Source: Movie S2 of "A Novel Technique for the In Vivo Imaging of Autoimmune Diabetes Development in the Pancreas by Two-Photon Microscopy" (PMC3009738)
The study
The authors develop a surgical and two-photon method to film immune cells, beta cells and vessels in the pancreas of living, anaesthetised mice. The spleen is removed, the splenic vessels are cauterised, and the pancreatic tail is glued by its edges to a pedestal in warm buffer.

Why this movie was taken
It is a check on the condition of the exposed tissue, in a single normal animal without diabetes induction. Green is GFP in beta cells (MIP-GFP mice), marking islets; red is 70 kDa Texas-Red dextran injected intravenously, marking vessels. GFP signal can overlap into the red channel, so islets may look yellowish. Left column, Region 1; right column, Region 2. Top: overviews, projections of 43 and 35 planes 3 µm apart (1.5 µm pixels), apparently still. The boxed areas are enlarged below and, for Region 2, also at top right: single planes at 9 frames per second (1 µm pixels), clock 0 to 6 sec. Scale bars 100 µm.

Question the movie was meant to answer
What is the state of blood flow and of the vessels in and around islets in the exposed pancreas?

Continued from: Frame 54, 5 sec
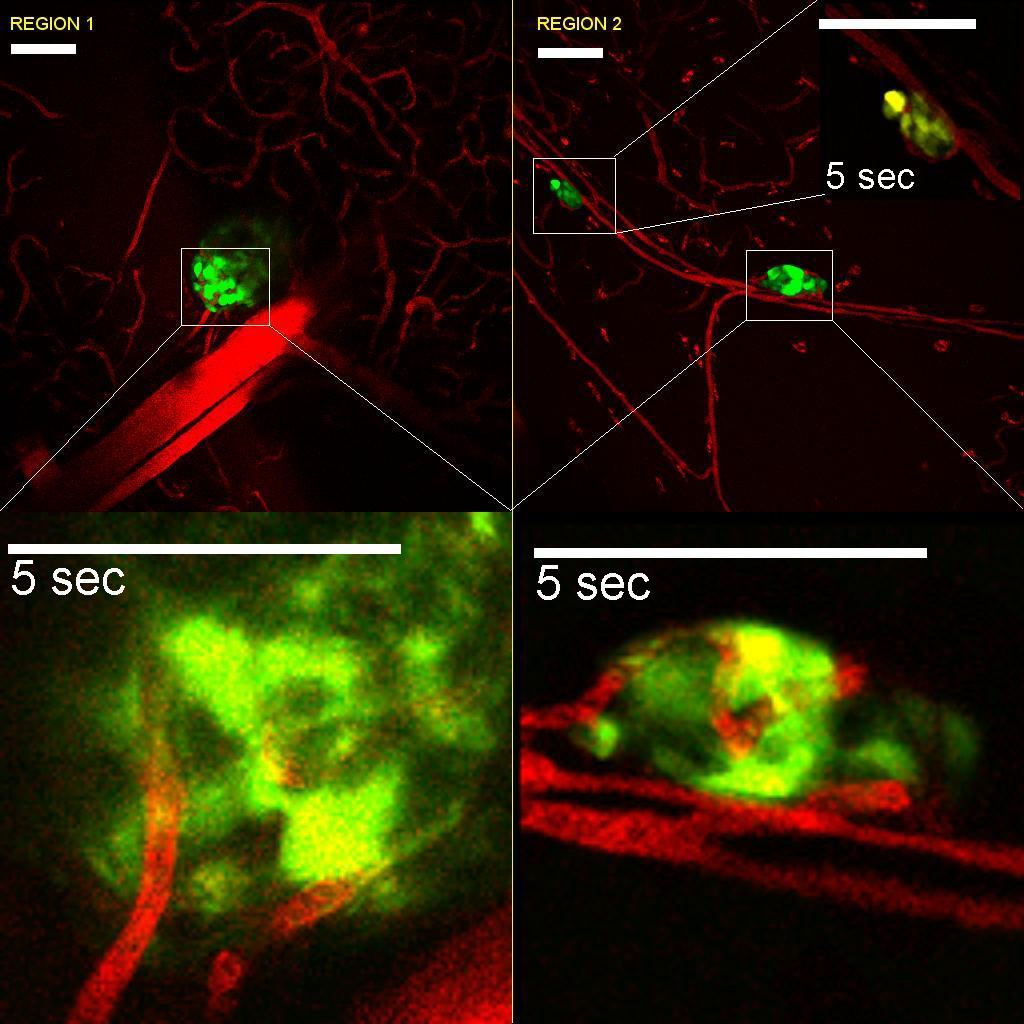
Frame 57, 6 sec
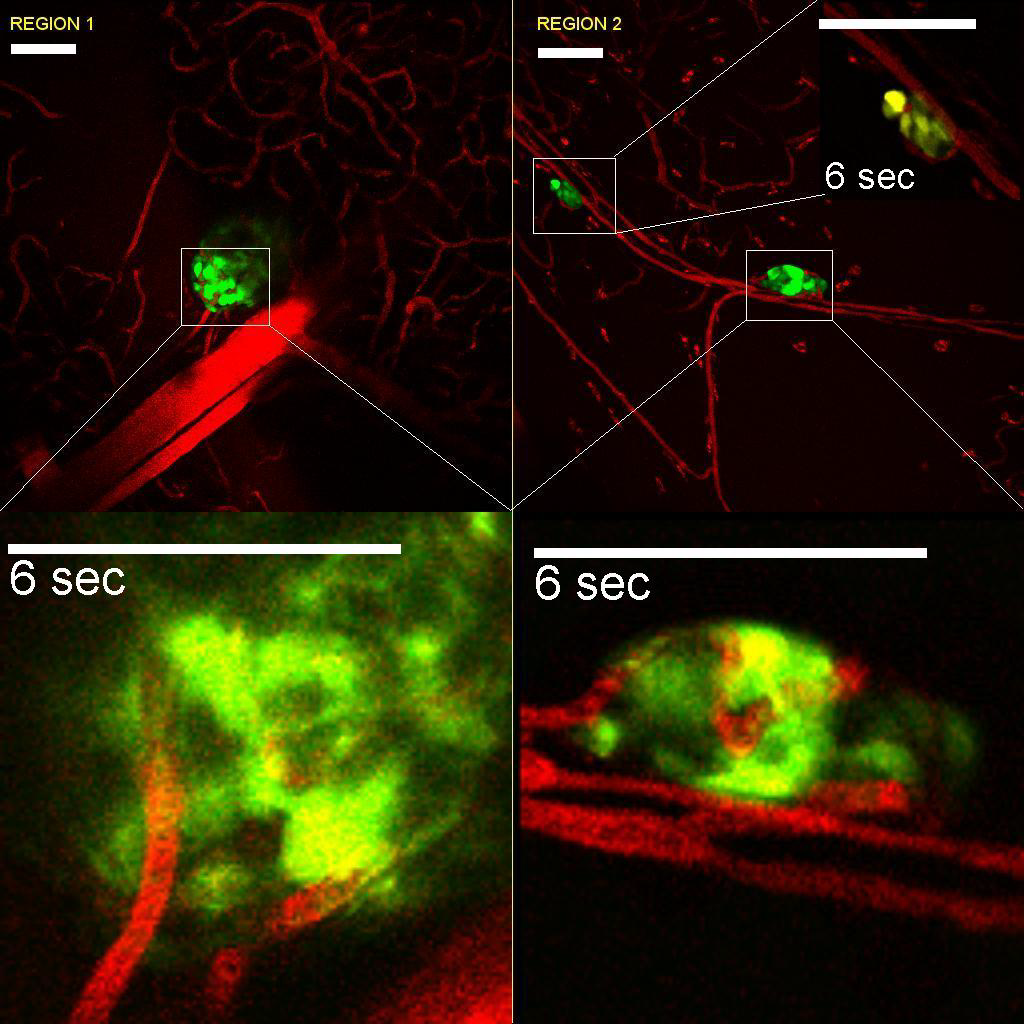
The vessels around both islets are still open and filled six seconds in, though tissue movement probably explains much of this last change in Region 2. The short lower segment starts evenly filled, then its body dims to leave a round bright tip. At the same time the slit between the parallel vessels lengthens and the beta cells change slightly. This recurring pattern fits breathing or a pulse at least as well as red cells. Between the beta cells, dextran again rims a larger dark centre, so that shape probably depends on depth too.

In Region 1, the small profile's dark centre briefly fills with dextran, nearly doubling in brightness, then returns, while the segment beneath the islet loses its hollow look. The beta cells nearby hold steady, so plasma passing between red cells fits, and a permanently lodged cell does not.

Overall, the recording supports flowing blood in open, intact vessels in both regions. The strongest evidence is the Region 1 flank capillary, which filled with plasma along its whole visible length three times, each for one image. Dextran outside the vessels does not build up. The recording gives no direction and only a rough lower limit for speed, and six seconds cannot exclude slow leakage.

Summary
Pancreatic islets rely on blood vessels to bring glucose to beta cells and carry insulin away. Here GFP marks the beta cells and 70 kDa dextran marks the plasma. At 0 sec dextran fills vessels around both islets in close-up, and between beta cells in the larger Region 2 islet. From 0 to 6 sec these vessels stay filled, with no lasting narrowing, blockage or spread of dextran into tissue.

The dextran signal flickers inside the vessels of both regions far more than in the beta cells around them, and its pattern is renewed from one image to the next. Passing red cells, which exclude dextran, would do this. The clearest case is the capillary along the Region 1 islet's flank. It is usually mottled with dark specks, but at 2, 4 and 5 sec it turns smooth and about a fifth brighter along its visible length of about 70 µm, each time for a single image. A small profile below that islet fills at 2 sec, is ring-shaped at 3 sec, and fills and empties again at 5 and 6 sec. In Region 2, the vessel leading to the upper margin of the larger islet brightens and dims sharply at 3 sec. The short segment below that islet also empties and refills, but part of its change follows a tissue rhythm of nearly four cycles per second, probably breathing or heartbeat, which also dominates the parallel vessels past the islet.

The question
The movie answers this largely. Lumens in and around the islets remain open to plasma and sharply outlined from 0 to 6 sec, and dextran outside them does not build up, so there is no gross leak. Blood flow is well supported in Region 1, by the flank capillary at 2, 4 and 5 sec, and probable in Region 2, by the upper-margin vessel at 3 and 5 sec and the capillary between beta cells from 0 to 5 sec. These changes are not explained by the movement seen in the beta cells. No single red cell can be followed, so direction is unknown. The rapid filling and emptying of the flank capillary suggests a speed of roughly half a millimetre per second or more, comparable with 0.4–1.4 mm per second in mouse brain capillaries (PMC7758475). Six seconds cannot exclude slow leakage, and one animal without an unoperated comparison cannot show that perfusion is normal.

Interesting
First, the Region 1 flank capillary receives long stretches of plasma almost free of red cells (2, 4 and 5 sec), and at 4 sec a darker stretch follows within about two-tenths of a second. Uneven sharing of red cells at an upstream branch could do this, as could low haematocrit after surgery or white cells briefly holding red cells back. My confidence in the plasma gaps is high, in their cause low. Line scans with labelled red cells and leukocytes, in operated and unoperated mice, would separate these.

Second, Region 2's overview has fewer winding capillaries than Region 1's and many short, isolated dextran-bright profiles, some with dark centres. They could be phagocytes that took up dextran, or pieces of partly perfused capillaries. My confidence is moderate that the regions differ, low on the cause. Macrophage and endothelial labels, plus repeated dextran injection, would test this.

Third, both small Region 2 islets lie along the same vessel bundle. In other work most islets touch no arteriole, and those that do are larger (PMC10378168), so these vessels may be venules, or the pairing may be chance or a trace of islet development beside vessels or ducts. My confidence in the position is high, in its meaning low. Whole-pancreas clearing with arteriole, venule and duct labels would measure the association.

